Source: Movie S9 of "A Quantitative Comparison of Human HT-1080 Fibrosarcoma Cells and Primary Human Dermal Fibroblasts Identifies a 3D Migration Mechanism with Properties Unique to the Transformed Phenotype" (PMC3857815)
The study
The authors compare the movement, shape and adhesion of a tumour cell line (HT-1080) with those of primary skin fibroblasts, on flat patterned surfaces and inside 3D gels. Most 3D work uses a synthetic, protease-degradable PEG hydrogel; collagen is used as a naturally derived matrix for comparison.

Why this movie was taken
It shows HT-1080 cells in the collagen condition. Cells were mixed into 1.7 mg/mL rat tail type I collagen at 200,000 cells/mL, gelled, and kept overnight in serum-containing medium at 37 °C and 5% CO2 before filming. No inhibitor treatment is mentioned. It is a single panel of greyscale transmitted-light images with no fluorescent marker, in a single focal plane within the gel, so cells can enter or leave focus. One frame every 15 min, 24 frames, clock in Hr:Min from 00:00 to 05:45. Scale bar (top right) 50 µm.

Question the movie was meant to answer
How do HT-1080 cells behave in a collagen gel over about six hours, in position and in shape?

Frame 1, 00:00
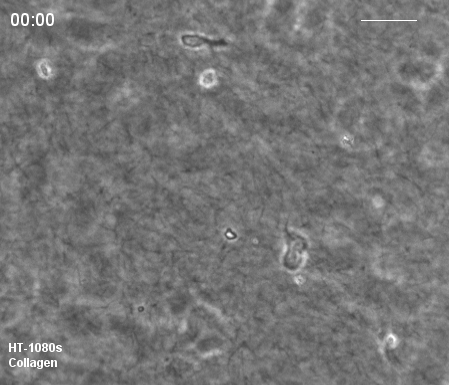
HT-1080 fibrosarcoma cells here sit inside a mesh of type I collagen fibrils, which they grip through collagen-binding integrins (mainly α2β1 in other work). To move through such a gel, a mesenchymal cell typically pushes out an actin-driven protrusion, anchors it to fibrils, pulls with actomyosin and then releases its rear. It must also squeeze its nucleus through the pores or widen them with proteases such as MT1-MMP; no inhibitor is mentioned, so both routes should be open. The movie tests how far these cells travel, and how their shape changes as they do so.

After a night in the gel, the cells are in mixed states. The uppermost in-focus cell is polarised, a body about 20 µm long drawn out into a dark, tapering process, about 43 µm in all; a single frame cannot say whether that process is leading edge or retracting tail. The larger cell right of centre has a broad body and a thin extension running into the matrix, so it has probably engaged fibrils. Its rounded neighbours, about 15 µm across, show no clear protrusions and may be unspread, dividing, dying or partly out of focus. Blurred outlines mark cells at other depths. Fine fibrils are faintly visible throughout, with no obvious large-scale alignment.

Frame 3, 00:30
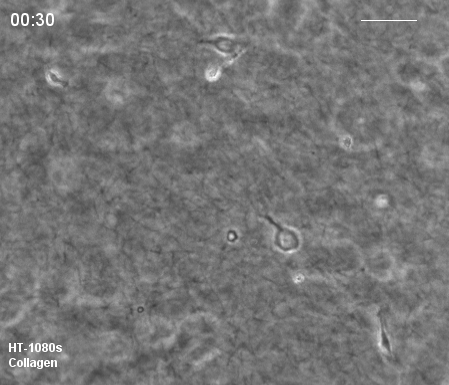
The HT-1080 cells are migrating actively, and the uppermost one settles the earlier question: its dark process was the leading edge. The body thickened into that process by 00:15, then advanced about 30 µm in 30 minutes (roughly 1 µm/min), leaving a thin tail. Small immobile particles elsewhere stayed put, ruling out gel drift. Such a cycle fits a protrusion anchored to fibrils, followed by actomyosin pulling the body forward.

The larger cell shows the pulling more directly. It redirected and thickened its process, and the collagen ahead of that process was drawn about 1.5 µm back toward the cell, less with distance but detectable for roughly 100 µm. The process therefore grips the network and loads it, while the rounding body followed by about 13 µm. Which motor and adhesions do this is not shown.

The rounded cell below the uppermost one is alive: by 00:30 a beaded strand about 30 µm long links it to the upper cell's front. It is probably the rounded cell's own new protrusion, but it could belong to the upper cell; overlap in depth cannot be excluded. The left-hand cell put out a short process and shifted about 10 µm, while the lower-right cell became a spindle, partly perhaps through refocusing. Shape therefore changes within 15 minutes.

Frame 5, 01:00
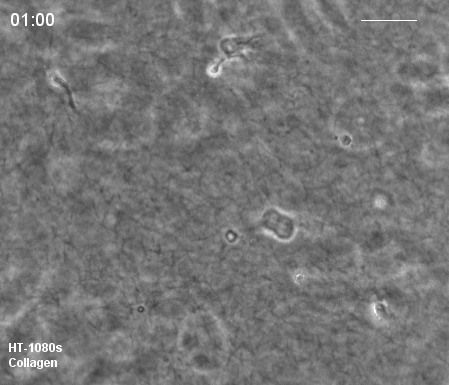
The HT-1080 cells are at different steps of the same protrude-and-pull cycle, so their speeds differ within one gel. The lower-right cell shows the pulling step: its body moved about 28 µm along its long process, mostly by 00:45, and shortened from a spindle to a compact form. That supports a real elongation at 00:30 rather than just refocusing. The left-hand cell is still protruding: its process lengthened by about 20 µm and bent, while its body barely moved, probably because the process is following fibrils or gaps before traction builds.

The large cell let go of its collagen. As its process disappeared by 00:45, the network ahead sprang back about 1.5 µm away from it, much the same amount as it had been drawn in before, so the loaded fibrils recoiled elastically. The body still gained about 16 µm and by 01:00 is two-lobed with a waist. The nucleus and cytoplasm may be squeezing through a tight pore, though early division remains possible.

The uppermost cell stalled: its tail withdrew, yet its body hardly advanced while its front appears to have forked. Competing protrusions could explain this, but the lower branch may belong to the rounded neighbour still linked to it.

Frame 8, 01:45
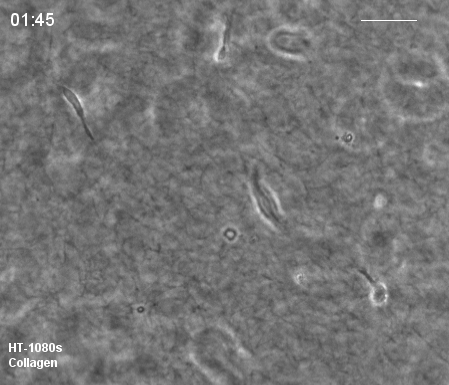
The HT-1080 cells repeat the protrude-and-pull cycle, and the large cell now shows how one can choose a new direction. It stays single, which argues against the division considered at 01:00. By 01:15 it has several corners, probably competing protrusions; by 01:30 one dominates, and by 01:45 the cell is a spindle about 65 µm long, its body shifted about 25 µm. Polarised actin assembly in front and contraction behind would explain this.

The left-hand cell supports the earlier traction idea: its process grew first, then its body followed by about 25 µm, mostly after 01:15, while the tip stopped advancing.

The uppermost cell resumed migration, covering about 55 µm (1.2 µm/min) and blurring as it changed depth. It parted from its neighbour, which kept a process and re-aimed it, so the linking strand was most likely the neighbour's own. The lower-right cell extended a new process, and its body followed by about 15 µm.

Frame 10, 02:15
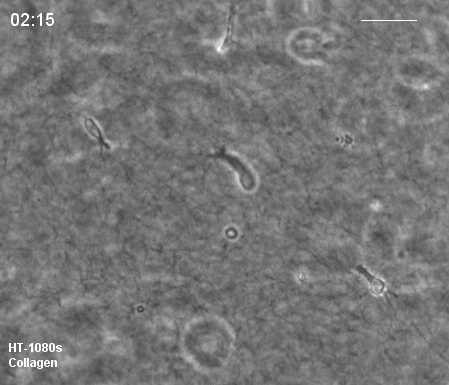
The HT-1080 cells show that front and rear advance in separate bursts. The large cell's rear retracted first, moving about 30 µm by 02:00 (roughly 2 µm/min) while its front gained about 20 µm, so the spindle collapsed into a teardrop. Sudden release of rear adhesions under actomyosin tension would explain this. By 02:15 the rear had slowed, and the front turned, bending the cell and sprouting two short branches. These may be probing alternative fibrils or gaps.

The left-hand cell shortened from about 55 to 35 µm as its rear caught up with a slower-moving tip, which then forked. In both cells, the forked front probably marks a fresh choice of direction.

The lower-right cell thickened its process, but its body moved less than 10 µm; thin strands now trail behind it, either retraction fibres or small new protrusions. The formerly linked neighbour remains elongated along its process, with little net movement. The blurred lower cell now looks round, but a change in depth could produce that outline.

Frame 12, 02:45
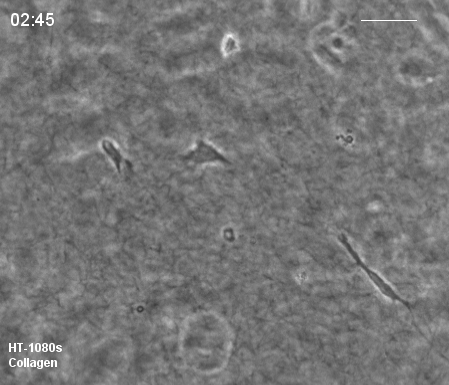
The HT-1080 cells show that a protrusion can have three outcomes: stretching the cell, leading the body, or failing. The lower-right cell became bipolar: its compact body flattened by 02:30, and by 02:45 it was a spindle about 90 µm long. Its front advanced about 35 µm, mostly after 02:30, while the body barely moved and one rear strand thickened. Opposed adhesions probably hold it in a tug-of-war. The rear strand is now a real process, though it may have begun as a retraction fibre.

The large cell moved about 30 µm. Its rear again retracted first (about 20 µm by 02:30), then it broadened into a triangle with competing corners, as at 01:15.

The left-hand cell advanced about 25 µm on its old heading despite a still-forked front, so a fork need not mean a turn. The formerly linked neighbour lost its long process and became compact without following it, probably because its anchorage failed, though the process may have left focus.

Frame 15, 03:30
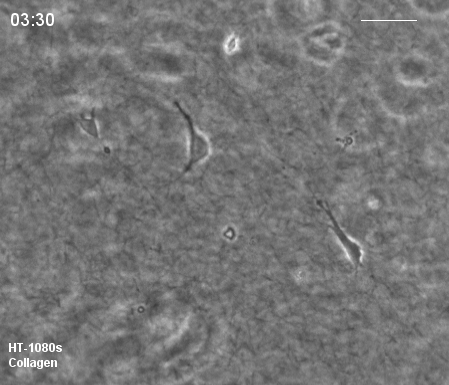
The HT-1080 cells resolve competing adhesions differently: one releases its rear, another reverses, and a third stays held. In the lower-right cell, the rear end snapped in by about 40 µm by 03:00 (nearly 3 µm/min) and the body rounded up toward the front. The front then kept advancing, about 35 µm in all. This supports the suggested tug-of-war, with the rear adhesions probably giving way under actomyosin tension.

The left-hand cell extended its forked front until 03:00, then reversed: its body moved about 30 µm the other way, and by 03:30 the new front carried two thin protrusions. So that fork did precede a turn, after a delay. The abandoned fork is gone by 03:15, leaving a dark bead about 5 µm wide where a round knob had bulged from the cell's flank at 03:00. By 03:30 the bead has shifted with the cell at a nearly constant gap, so it is probably that knob, or the gathered remains of the old front, on an unresolved tether rather than a shed fragment.

The large cell lost one corner and became a crescent between two opposed arms. Its body moved under 10 µm, while the upper arm gained about 40 µm and the lower shortened after 03:15, perhaps tipping the balance.

The blurred lower cell kept its round outline until 03:15 and lost it by 03:30, when a straight elongated edge appeared on one side; respreading, division or refocusing could each do this.

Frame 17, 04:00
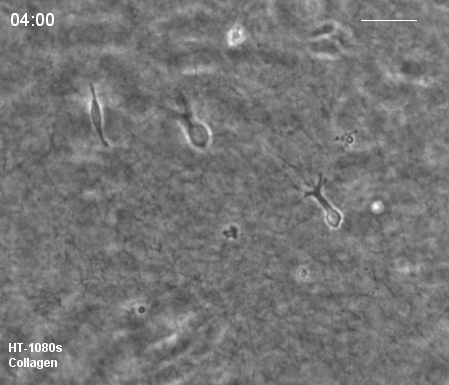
The HT-1080 cells are settling on one dominant front each, and the large cell's two-armed contest has ended. Its lower arm disappeared between 03:45 and 04:00, and the body rounded and shifted about 10 µm toward the upper arm, which shortened, thickened and forked. Probably the lower adhesions gave way and actomyosin tension gathered the cell toward its remaining anchors, although part of the upper arm may have left focus.

The left-hand cell replaced its two thin protrusions with one and became a spindle about 55 µm long. A continuous tail has joined it to the bead since 03:45, supporting a tether over a shed fragment. That end has stayed nearly still since 03:30, so it is probably anchored while the front stretches the cell.

In the lower-right cell, the rear advanced about 40 µm (1.3 µm/min) and the body rounded up behind a slower front. By 04:00 that front had split into branches, probably probing different fibrils or gaps; no turn is visible yet.

The blurred lower cell, round for at least an hour until 03:15, is now replaced by two elongated outlines lying side by side. It may have divided, since HT-1080 cells in this study's synthetic gel also round up before separating into two, but two cells overlapping in depth could look the same.

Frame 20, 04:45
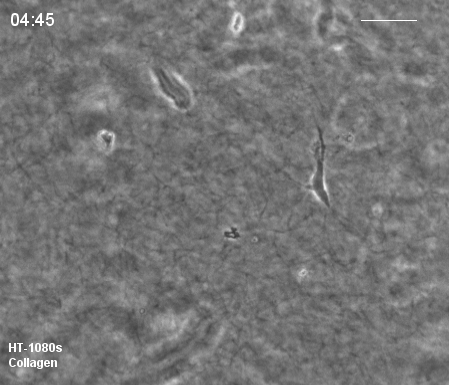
The HT-1080 cells show that choosing a front does not guarantee the body will follow. In the lower-right cell, the branched front of 04:00 resolved into a modest turn: one branch advanced about 45 µm, faster after 04:15, while its rival dwindled to a stub. The body then followed and by 04:45 the cell was a spindle about 70 µm long. Actin assembly and firmer adhesion probably favoured the winning branch.

The left-hand cell reversed a second time. Its new front, not its anchored end, gave way by 04:15: that end pulled in about 35 µm (over 2 µm/min) and rounded into the body. The formerly anchored tail then became the leading process, extending past its old tip on the cell's original heading and forking by 04:30. Probably the front's adhesions were the weaker side, so actomyosin tension gathered the cell toward the end that held. By 04:45 this process too was lost and the cell was compact, with the body little moved. It probably lost its anchorage and retracted, though a slight focus shift may hide part of it.

The large cell's rear moved about 40 µm toward its former upper arm, half of it by 04:15, supporting the idea that those anchors held. Its blurred outline suggests it also changed depth.

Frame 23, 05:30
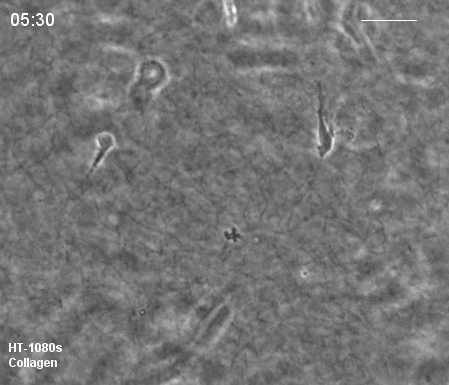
The HT-1080 cells show both ways out of a contest between fronts: steady travel on a chosen one, and a reset after failure. The lower-right cell kept its heading, its tip advancing about 40 µm and its rear about 45 µm (near 1.3 µm/min until 05:15, then slower). Its length stayed at about 55–70 µm, so front adhesion and rear release are probably better matched than in its earlier bursts. A thin spike on one flank stayed almost fixed in the gel while the body slid past it between 05:00 and 05:15, as an anchored protrusion would, though a taut fibril could look alike; by 05:30 at most a nub remains there.

The left-hand cell rounded to about 13 µm by 05:00, supporting retraction over refocusing, then pushed out two processes in different directions by 05:15. By 05:30 one had gone and the other reached about 30 µm. The body is nearly still, yet the collagen ahead of that process was drawn roughly 1 µm toward the cell. Polarity, and probably traction, were thus rebuilt within 30 minutes, before translocation.

The large cell shifted roughly 20 µm, then rounded and lost its old front; a blurred new process now points partly back the way it came, so it is probably repolarising. The formerly linked neighbour has edged about 25 µm since 03:15 while compact, reaching the edge of the field with no long process in focus.

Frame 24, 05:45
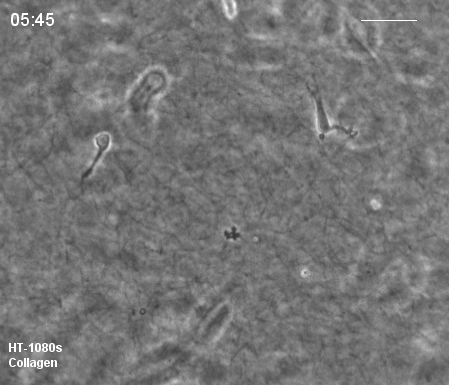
The HT-1080 cells end the film still cycling, and the lower-right cell again lets its rear catch up with its front. Its rear advanced about 18 µm (1.2 µm/min) while its front gained under 10 µm and split into two thin prongs, so the body shortened. From the flank opposite the earlier spike, a bent strand now trails back to a cluster of particles that had sat in the gel since the start. The cluster shifted about 5 µm between 05:00 and 05:45, partly along the cell's path, so the strand is probably a trailing process, or fibrils attached to it, that tugs on the gel. The round knob at the rear is probably retracting membrane and cytoplasm.

The left-hand cell is still at the protrusion step: its process thickened at the end and gained under 10 µm, yet the body hardly moved. The collagen it had drawn in has not sprung back, so the pull is probably holding while the rear or the nucleus resists.

The blurred large cell above it has now elongated to about 40 µm along its new process, roughly at right angles to its earlier heading or slightly backward. That makes a change of polarity likely, though defocus hides detail.

Over almost six hours, the cells repeatedly changed shape and heading, with no evident shared direction.

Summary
HT-1080 cells migrate through the collagen mostly in a repeating mesenchymal-type cycle: a process extends, the body follows, and the rear lets go. Actin-driven protrusion, integrin anchorage and actomyosin pulling would explain this; none was labelled, but the collagen itself was seen to be drawn toward two cells' processes. The uppermost cell advanced about 30 µm by 00:30 and later blurred out of focus. The large cell lost its first process at 00:45 as the collagen recoiled, became a 65 µm spindle by 01:45, a triangle by 02:45 and two-armed by 03:30. It resolved that contest by 04:00, moved on partly defocused, and probably repolarised after 05:15. The lower-right cell stretched to about 90 µm at 02:45, released its rear by 03:00, and travelled steadily from 04:45 to 05:30. The left-hand cell advanced, reversed by 03:30, reversed again by 04:15 when its new front collapsed, rounded by 05:00, and regrew a process that pulled on collagen without moving the body by 05:45. Polarity was therefore repeatedly lost and rebuilt, and progress depended on which end's anchors held.

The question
The movie answers this clearly for individual cells and only partly for the population. HT-1080 cells are motile and highly changeable in shape, switching among round, spindle, forked and triangular forms, often within 15–30 minutes. Comparing 00:00 with 05:45, the lower-right cell moved about 210 µm net, the large cell probably about 195 µm, the left-hand cell about 80 µm and the formerly linked neighbour about 65 µm, the last part of it while compact. The frames at 01:45, 02:45 and 04:45 show the intervening shapes. One blurred cell rounded from 02:15 to 03:15 and may then have divided. Only a few cells stay traceable, movement in depth is unmeasured, and one field cannot give reliable average speeds, test for directional bias or compare matrices.

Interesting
1. Retraction is often faster than advance, at either end. Rears moved 2–3 µm/min around 02:00 and 03:00, and the left-hand cell's failed front collapsed as fast by 04:15, against roughly 1 µm/min for many fronts. This could mean stored tension is discharged when adhesions fail. I am fairly sure of the bursts, less of the cause. Faster imaging of labelled myosin and paxillin, with and without blebbistatin, would test it.

2. Collagen moved with the cells' grip. It was drawn about 1.5 µm toward the large cell by 00:30 and recoiled by a similar amount at 00:45, and roughly 1 µm toward the left-hand cell's process by 05:30. Confidence is good for the first event and moderate for the second. Fibril reflection imaging in three dimensions, with labelled integrin, would test it.

3. The left-hand cell reversed twice (after 03:00 and by 04:15), the second time using its anchored tail as the new front. A tight pore, lost traction or spontaneous repolarisation could each explain it; confidence in the cause is low. Three-dimensional imaging of nucleus and fibrils, varying pore size and blocking MT1-MMP, could separate these.

